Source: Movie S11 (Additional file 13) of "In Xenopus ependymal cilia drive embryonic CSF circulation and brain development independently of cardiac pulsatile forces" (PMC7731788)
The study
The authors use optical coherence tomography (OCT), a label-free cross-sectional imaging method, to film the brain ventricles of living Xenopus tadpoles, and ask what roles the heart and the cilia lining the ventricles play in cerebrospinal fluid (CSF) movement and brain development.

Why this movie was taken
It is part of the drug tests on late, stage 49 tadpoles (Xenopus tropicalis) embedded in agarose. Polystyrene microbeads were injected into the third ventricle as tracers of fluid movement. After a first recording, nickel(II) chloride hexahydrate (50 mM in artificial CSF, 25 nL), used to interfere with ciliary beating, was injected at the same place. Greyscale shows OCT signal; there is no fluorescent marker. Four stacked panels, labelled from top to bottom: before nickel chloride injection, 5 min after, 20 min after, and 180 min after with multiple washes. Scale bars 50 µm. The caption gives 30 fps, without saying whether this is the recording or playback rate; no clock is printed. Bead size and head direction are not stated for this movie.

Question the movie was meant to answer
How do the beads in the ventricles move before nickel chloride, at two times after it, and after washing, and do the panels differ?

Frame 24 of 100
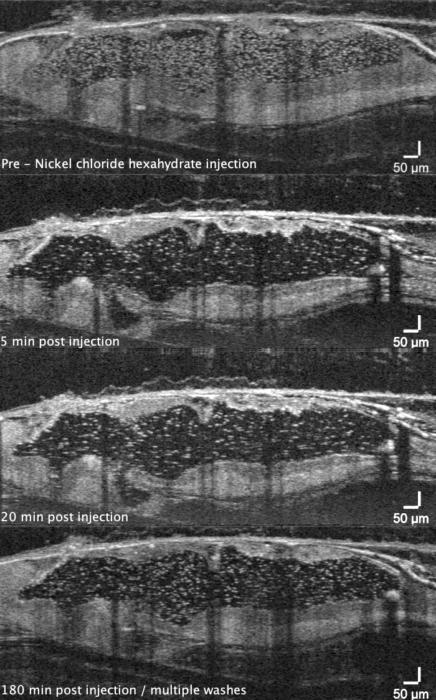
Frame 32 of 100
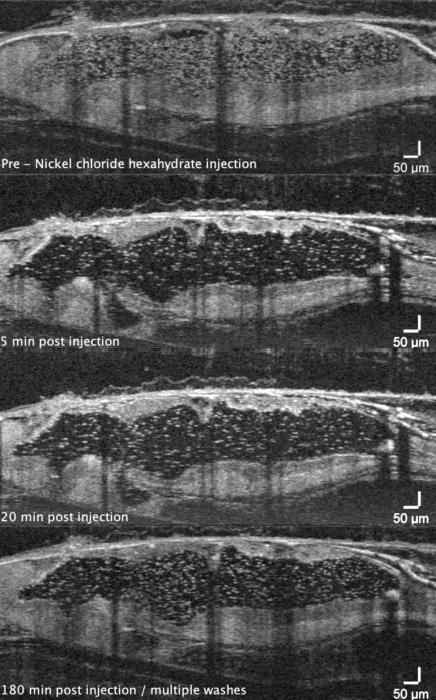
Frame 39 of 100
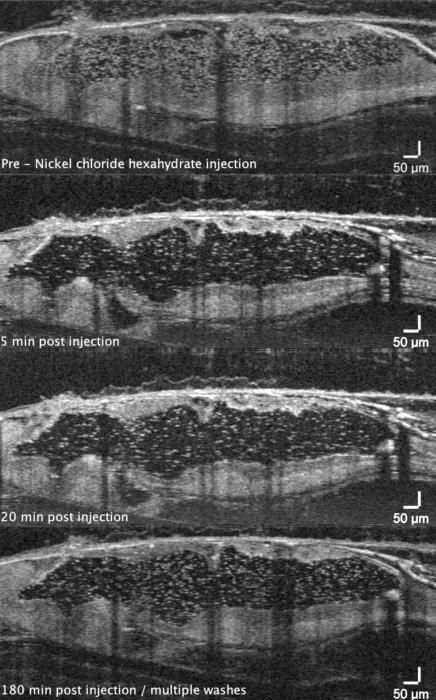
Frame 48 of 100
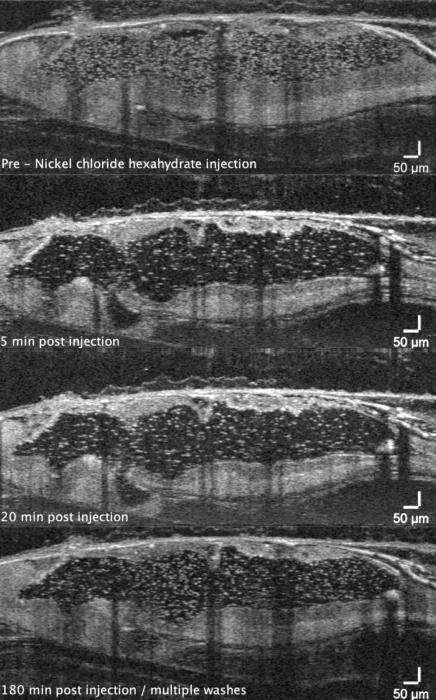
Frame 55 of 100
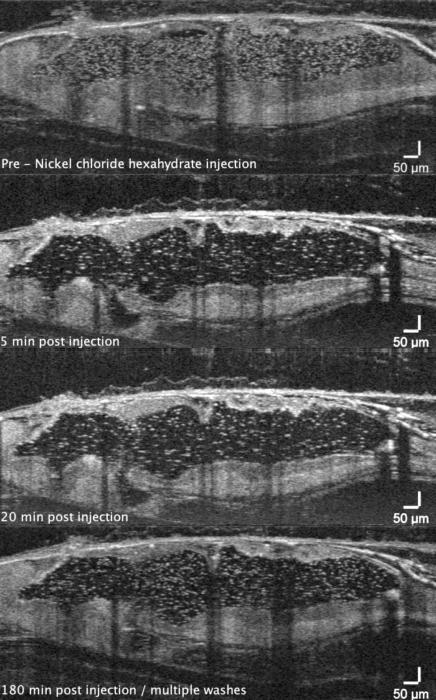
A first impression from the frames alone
Irregular, whole-system CSF pushes and recoils occur only after washing. Seen: shared fluid displacements occur at about frames 24-25, 65-69, 73-75 and 88-90. Midbrain roof beads jump 6 to 8 µm per frame toward the snout, and a tailward nudge precedes one surge and a recoil follows another. Neural walls move about half a micrometre or less. Inference: a pressure or volume pulse adds to steady ciliary loops, probably from small muscle, breathing or body movements. Uneven spacing argues against a regular heartbeat. Their absence at 5 and 20 min could mean nickel quiets movement, but they are also absent before nickel, so waning anaesthesia after 3 h is a strong alternative.

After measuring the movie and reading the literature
Small body movements may jolt tadpole brain fluid
In 4 of 11 OCT recordings measured, the fluid in the imaged tadpole brain ventricles is briefly pushed forward or backward together, mostly when the head tissue is also moving; only one of two washed recordings shows it and three unwashed ones do too, so it is not a feature of washing, but what moves the fluid was not filmed.

The decisive test, recording muscle or heart together with the flow, does not exist in these files. The cause below is therefore inferred.

Seen: in the washed recording, beads step toward the snout together three times (24->25, 73->74, 88->89), with a weak tailward nudge at 65-68 and recoils at 76->77 and, weakly, 89->90. At the third-midbrain passage they move about 6-9 um in one frame instead of 1-3. None of the three sister panels shows this with the same measure. So the first reader saw a real event, clearest at 88.

One editing fault exists: frame 97 of the panel is a copy of frame 87. It lies outside the reported events. A missing frame would enlarge every local flow; at 88 a shared shift fits much better and normally tailward sites reverse, while the fit hardly separates the two models at 73 and 24, and at 24 the reversal is missing.

'Only after washing' is wrong. Pulses appear in 4 of 11 recordings measured: 1 of 2 washed and 3 of 9 others (before vanadate, 5 min after it, and untreated Movie S5). In all four, fluid displacement rises with tissue speed (rho 0.34-0.58, the lowest not significant after correction); in none of the five quiet drug-movie panels does it. Movie S3, with still tissue, has none.

The best explanation is movement of a live animal held in agarose, pushing CSF through connected ventricles. Several measurements weaken it. Tissue steps in the washed panel barely exceed those of quiet panels; only slow skin wander is clearly larger. The push at 24 has no median tissue step. Fluid and tissue directions are unrelated there. In S5 and the pre-vanadate panel beads and tissue largely travel together, so only two of the four recordings clearly show fluid outrunning tissue. Movie S12, with a free tail, shows no pulse, though the tracker barely detected flow in it. A heartbeat is unlikely but was not filmed. Waning anaesthesia has no support in the passages read, which mention agarose only.

The source passages do not report the pulses and say pulsatile flow was undetectable in the main ventricles and body movement did not alter the pattern. The kind of event is known from zebrafish, where contractions cause sudden flow in either direction and slower counter-flow. What is left as new is the species and place, from few animals and seconds of film: mainly a caution for reading drug effects from short clips.

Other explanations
(a) Dropped or misordered frames: true at frame 97; for the reported events about 7%, well excluded at 88, weakly at 24.
(b) Rigid sample or image shift: not enough for Ni-wash (tissue steps 0.1-0.4 px, beads up to 2-3 px); explains a large share of V-pre and S5. About 8% for the main events.
(c) Heartbeat: starts near 24, 65, 73, 88 are uneven; no autocorrelation peak above 0.15 to lag 29. Heart not filmed, so not excluded. About 6%.
(d) Washing or nickel rebound: V-wash has no pulse (max 0.09 px); pulses occur before drug and untreated. About 4%.
(e) Other, including lateral motion of the animal through the image plane, not testable in a single section. About 5%.
Variants of the best explanation: buccal or respiratory movement, not testable; waning anaesthesia, for which I found no anaesthetic mentioned in the passages searched, though that is not proof none was used. Nickel quietening movement cannot be separated from chance, since the pre-nickel panel is equally still.

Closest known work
Nearest opened: PMC6989091 (passages read), zebrafish central canal: muscle contraction gives a sudden CSF flow, rostral or caudal, followed by slower counter-flow; flow direction is unrelated to contraction direction or strength; cites Olstad et al. for massive transient flow in brain ventricles. Same: abrupt, either direction, recoil, tied to movement, and no fixed relation of fluid to tissue direction. Differs: zebrafish, central canal, muscle motion measured. Left as new: Xenopus stage 49 brain ventricles, cause unmeasured.
Olstad paper itself not found; known only through PMC6989091 and the source.
PMC7731788 (source, passages read): no body-movement effect on circulation pattern at stage 46.
PMC3350447 (passages read): bead flow in anaesthetised (MS-222) Xenopus laevis stages 47-49; no movement pulses in passages found.
PMC6470164 (keyword search only): OCT of Xenopus CSF; no hit on such pulses.
PMC4915066 (search result only): directional CSF movement between zebrafish ventricles.

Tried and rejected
Large-window correlation blurred opposed flow layers, so small blocks with per-site medians were used. Dropped-frame model, duplicate search, heartbeat autocorrelation and rigid tissue shift were tested. Subtracting tissue motion did not remove the Ni-wash residual (rms 0.107 to 0.122) and hardly changed V-5min (0.112 to 0.103), but reduced V-pre (0.151 to 0.093) and raised S5 (0.171 to 0.218; beads move less than tissue). S12 gave no usable flow. S7 not tracked. First code attempts in checks failed. Outlying vectors beside the dark shadow near x 210 were not used. Not run: simultaneous muscle or heart recording and a paralytic (not in these files); an out-of-plane motion test.

